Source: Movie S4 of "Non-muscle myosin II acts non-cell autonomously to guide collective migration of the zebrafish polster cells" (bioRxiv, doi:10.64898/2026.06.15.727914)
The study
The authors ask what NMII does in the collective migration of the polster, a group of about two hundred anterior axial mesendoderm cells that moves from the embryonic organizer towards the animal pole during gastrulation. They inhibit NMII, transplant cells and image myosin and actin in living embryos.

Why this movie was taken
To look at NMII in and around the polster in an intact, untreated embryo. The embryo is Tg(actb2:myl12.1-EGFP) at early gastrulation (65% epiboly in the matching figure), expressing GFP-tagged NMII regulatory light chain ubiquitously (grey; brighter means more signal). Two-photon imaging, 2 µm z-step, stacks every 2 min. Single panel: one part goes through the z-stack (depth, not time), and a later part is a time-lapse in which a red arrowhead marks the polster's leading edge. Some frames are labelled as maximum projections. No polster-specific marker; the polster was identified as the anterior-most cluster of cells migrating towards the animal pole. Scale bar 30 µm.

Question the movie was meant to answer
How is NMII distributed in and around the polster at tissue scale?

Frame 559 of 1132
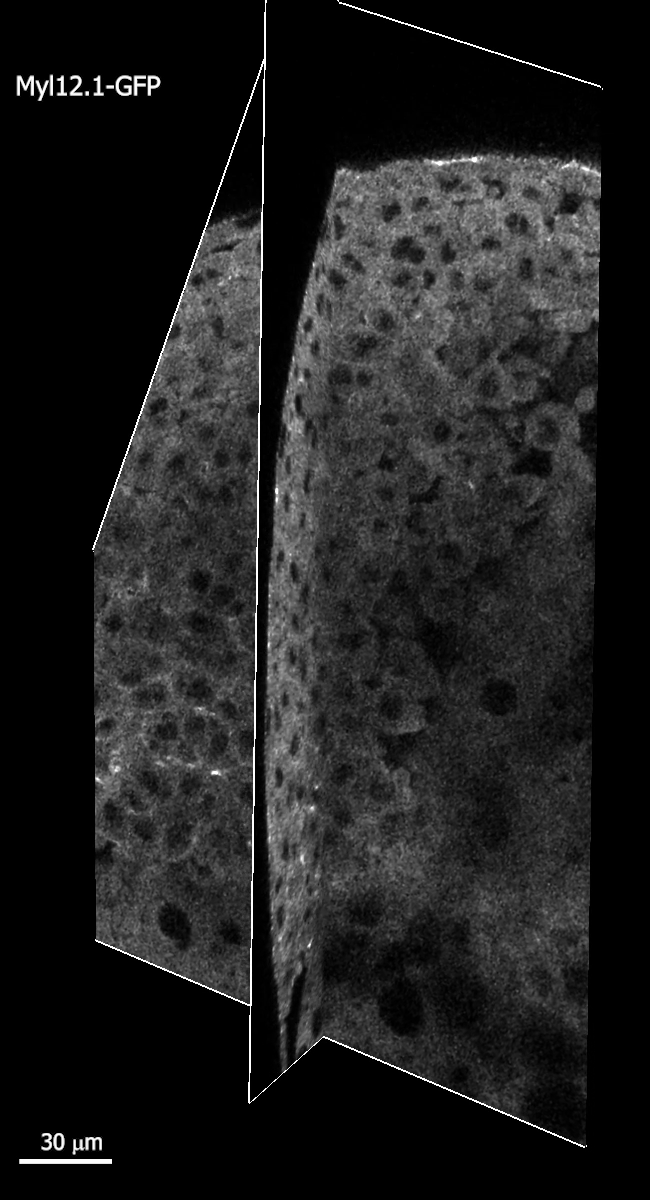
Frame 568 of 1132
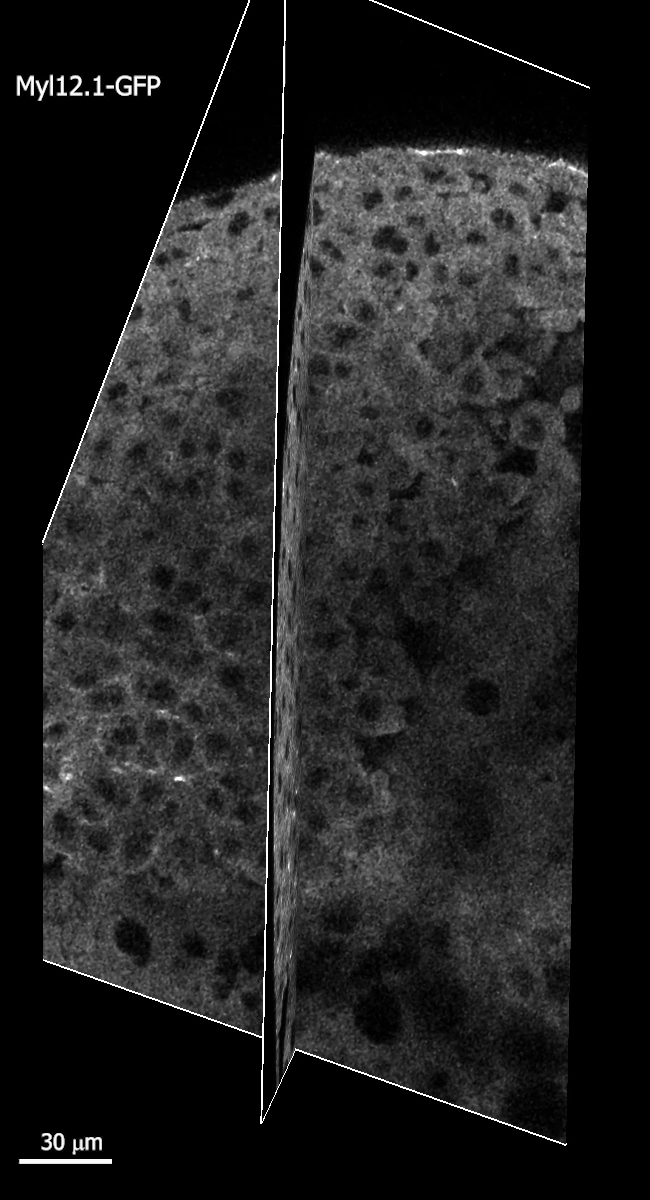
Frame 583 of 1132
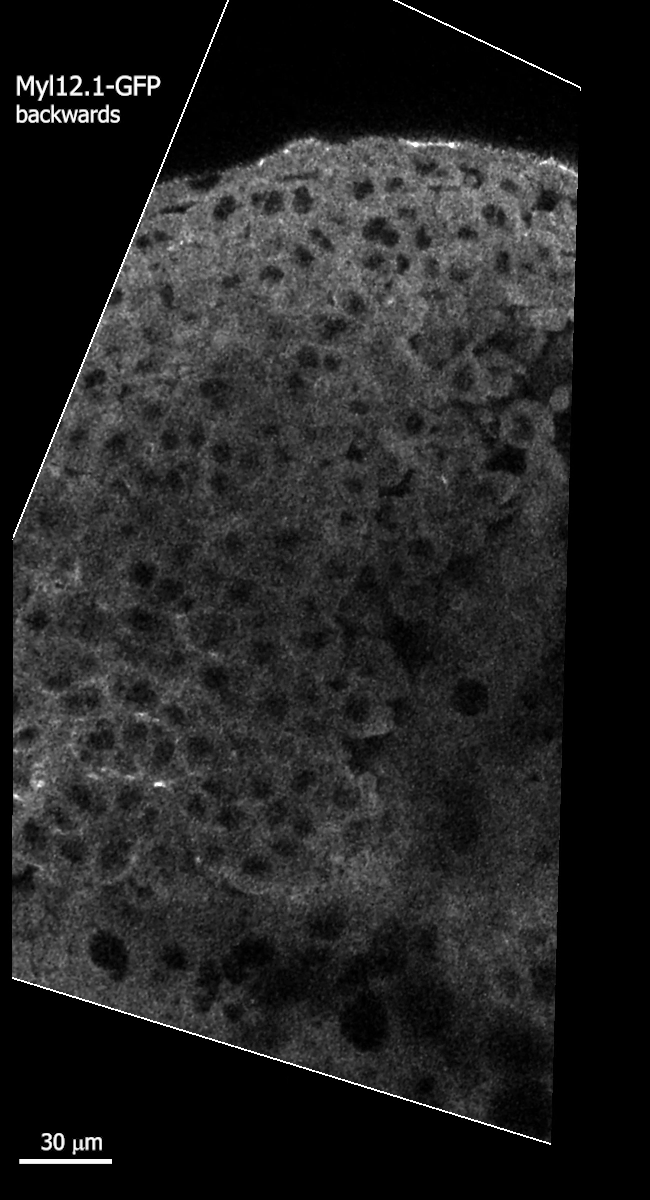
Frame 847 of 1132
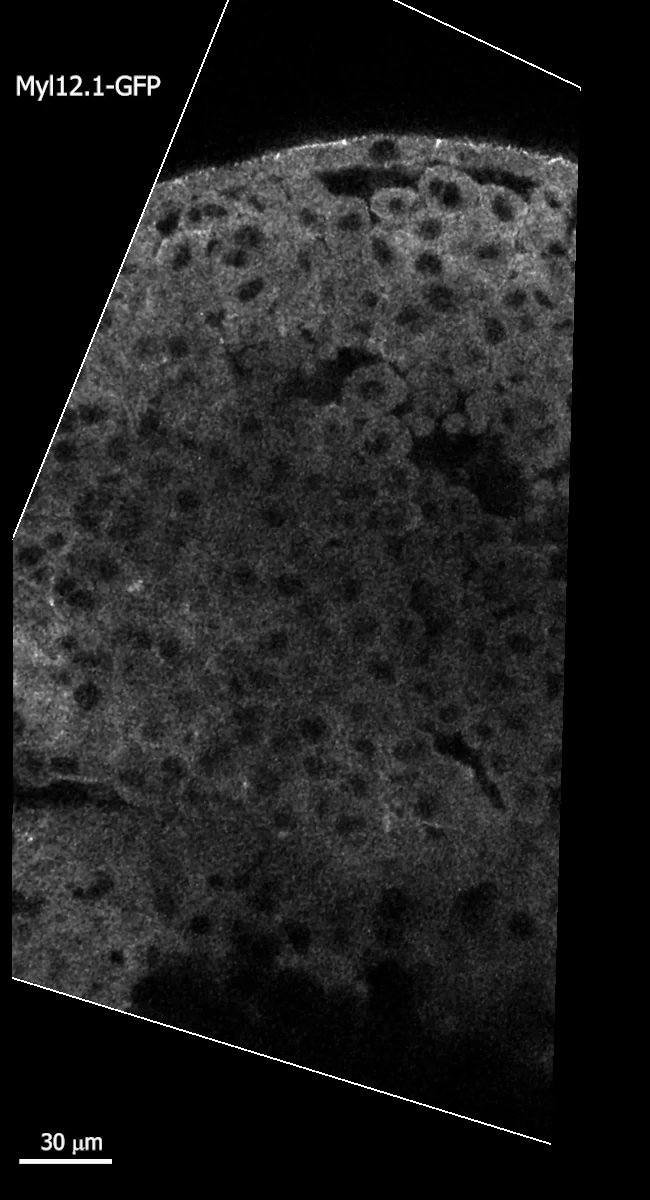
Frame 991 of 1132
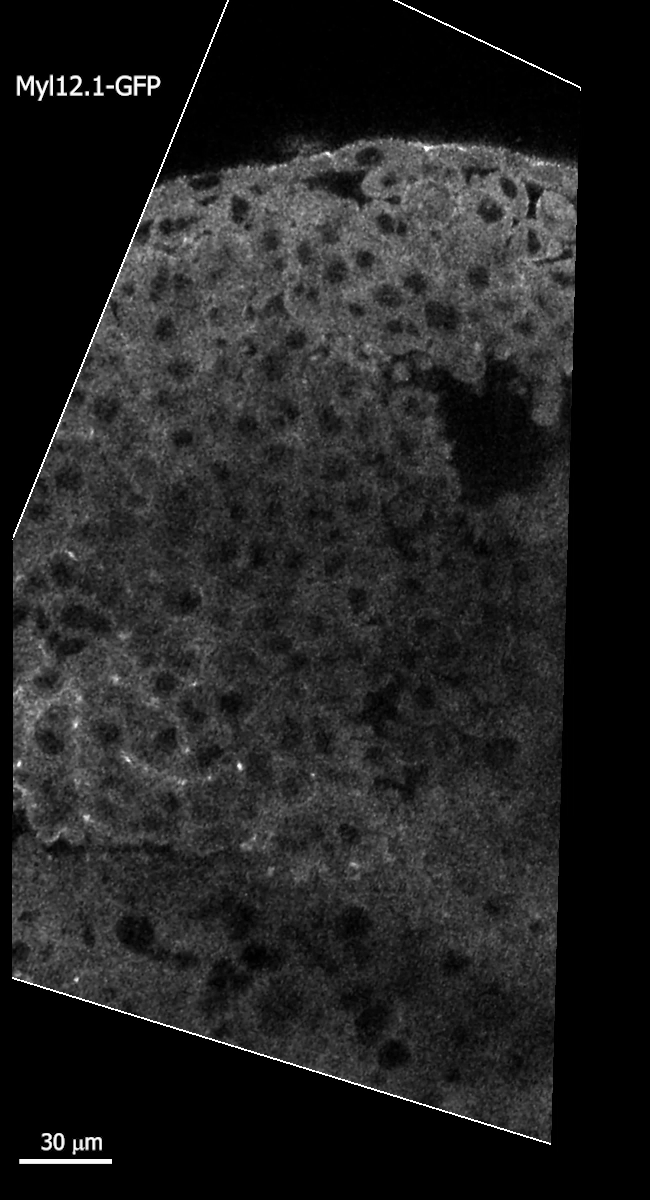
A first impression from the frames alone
Bright myosin contacts form broken multicellular rows, many of them roughly parallel to the margin, in cells moving opposite to the polster. Frames show Myl12.1-GFP concentrated at contacts and foci across several lateral marginal cells. They form a broken row (559-583), a curved chain (991-1002) and then roughly two parallel rows (1132), while this tissue moves vegetally. From other systems, myosin enriched on mediolaterally aligned contacts can shrink them and drive convergence and extension. My inference is that these cells use planar-polarised contractility for convergence or internalisation, or that the rows mark a tissue interface such as ectoderm against internalised mesendoderm. Orientation was judged by eye, and cells carrying the network may have moved into the plane from shallower levels.

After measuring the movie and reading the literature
Myosin outlines a cell cluster beside the polster
In one fish embryo, cells near the tissue edge to one side of the migrating polster show more bright myosin contacts, and one small cluster stays edged by a broken myosin line for about 20 minutes, but these contacts show no alignment through the depth of that tissue and the line's role is untested.

What cannot be tested comes first: this is one embryo without membrane or fate markers, no other movie shows the region, and contact shortening, tension and cell identity are unknown. Whether the myosin drives convergence or marks an interface therefore stays open.

At early gastrulation the polster moves towards the animal pole while tissue to its left, near the margin, is carried vegetally. The first reader saw bright myosin rows there. The late time-lapse has 20 time points; the earlier series is labelled as playing backwards, so the rows at 559-583 and 1132 are probably the same moment. The forward series shows one main object: a cluster of about 4-6 cells with a broken myosin chain on its vegetal side, up to 30 µm long, and a second arc opposite. It lasts 20-24 min and moves with its cells, so it is not noise.

Bright contacts are commoner near the margin in 10 of 11 z-slices, and commoner on the left than the right in 10 of 10; the near-far result holds at five detector settings. The left is slightly brighter, so optics may add to the contrast, and coverage rises again far from the margin.

Alignment is weak and not where the idea needs it. Across the volume the bias is indistinguishable from zero (0.05, CI -0.05 to 0.15), and in the left half it is 0.03 (CI -0.14 to 0.18; 6 of 10 slices). Against my reading, the right, more axial half has a small margin-parallel bias (0.10, CI 0.02 to 0.19; 8 of 11 slices), and the time-lapse plane has 0.15 (CI 0.02 to 0.29). Masking the cluster lowers the latter to 0.07 (CI -0.01 to 0.19).

No animal-vegetal shear crosses the row: tissue above, within and below moves vegetally at similar speed, and the change to animalward motion is a smooth left-right gradient elsewhere. A small sideways difference remains, so a co-moving interface is possible. Row length has no trend (Spearman 0.15, p=0.66), but that is not contact length.

The paper reports no supracellular myosin in or around the polster and, in the passages read, does not discuss the lateral margin; Fig. 5A includes some of the lateral foci without comment. The nearest work opened is chick mesendoderm, with oriented, tense myosin chains. What is left as new is one chain around one cluster in one zebrafish embryo. I favour stronger marginal contact myosin with a local outline (about 55%): a minor side observation, not evidence of planar-polarised convergence.

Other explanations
1. Planar-polarised contractility driving convergence. For: in-plane cos2θ 0.15, CI 0.02-0.29; weak bias in the right/axial half, 8 of 11 slices. Against: no bias in the left half, where the rows are; masked plane CI includes zero; row length shows no trend over 11 time points (Spearman 0.15, p=0.66), though this length is segmentation-dependent and single contacts were not followed; mean sideways drift only -0.92 px/2 min. About 15%.
2. Tissue interface (ectoderm/internalised mesendoderm). For: smooth two-sided outline; opposed flows in the same plane. Against: mean dy at five offsets across the row is 2.0, 1.9, 2.4, 1.7, 2.3 px/2 min, so no animal-vegetal shear there; the change to animalward motion is a smooth left-right gradient. For again: small sideways difference (dx -1.9 to -1.5 above, -0.1 within and below). A co-moving interface is not excluded. About 12%.
3. Local internalisation, rosette or clonal group edged by myosin. For: lens-shaped outline for 20 min. Untested: no depth tracking, no lineage. About 10%.
4. Optical or depth effect. For: right and deep side dimmer and noisier; left near-margin 87 vs 78 intensity. Against: near > far holds within slices and at five settings; the chain moves with its cells. As sole cause about 8%; it probably inflates the left-right contrast.

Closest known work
Nearest, opened in passages: PMC7033729. Chick mesendoderm precursors form transient chains of phospho-myosin-rich junctions perpendicular to the AP axis, under higher tension. Same: transient multicellular myosin chains near mesendoderm formation. Differs: flat epithelium, clear orientation, measured tension. Left as new: one such chain in deep cells beside the zebrafish axis, 1 cluster in 1 embryo.
Also opened in passages: PMC5882663, zebrafish notochord boundary tension; an AP-aligned axial boundary, unlike these rows. PMC12273642, zebrafish mesendoderm ingression delayed by myosin II inhibition; no myosin chains in the passages read. PMC12227548, patchy junctional phospho-myosin, randomly distributed, in zebrafish neuroectoderm. PMC13278970, stiffer, more adhesive marginal tiers before gastrulation.
Not opened, search hits only: PMC7815211, PMC7250581.

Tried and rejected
First ridge analysis contaminated by the image border and drawn frame (left-upper order 0.72); replaced by a masked version with a synthetic-angle test. Automatic margin detection failed on most slices, not used; the margin was set by hand as a straight line on 11 slices. The orthogonal section is foreshortened, so no angles taken. Row length depends on segmentation and is not contact length. Slice-bootstrap CIs treat neighbouring slices as independent and are probably too narrow. The idea that left-right contrast is purely optical was rejected as sole cause, not excluded as contributor. Nine literature searches matched titles and abstracts only, so absence of a report is weak evidence.

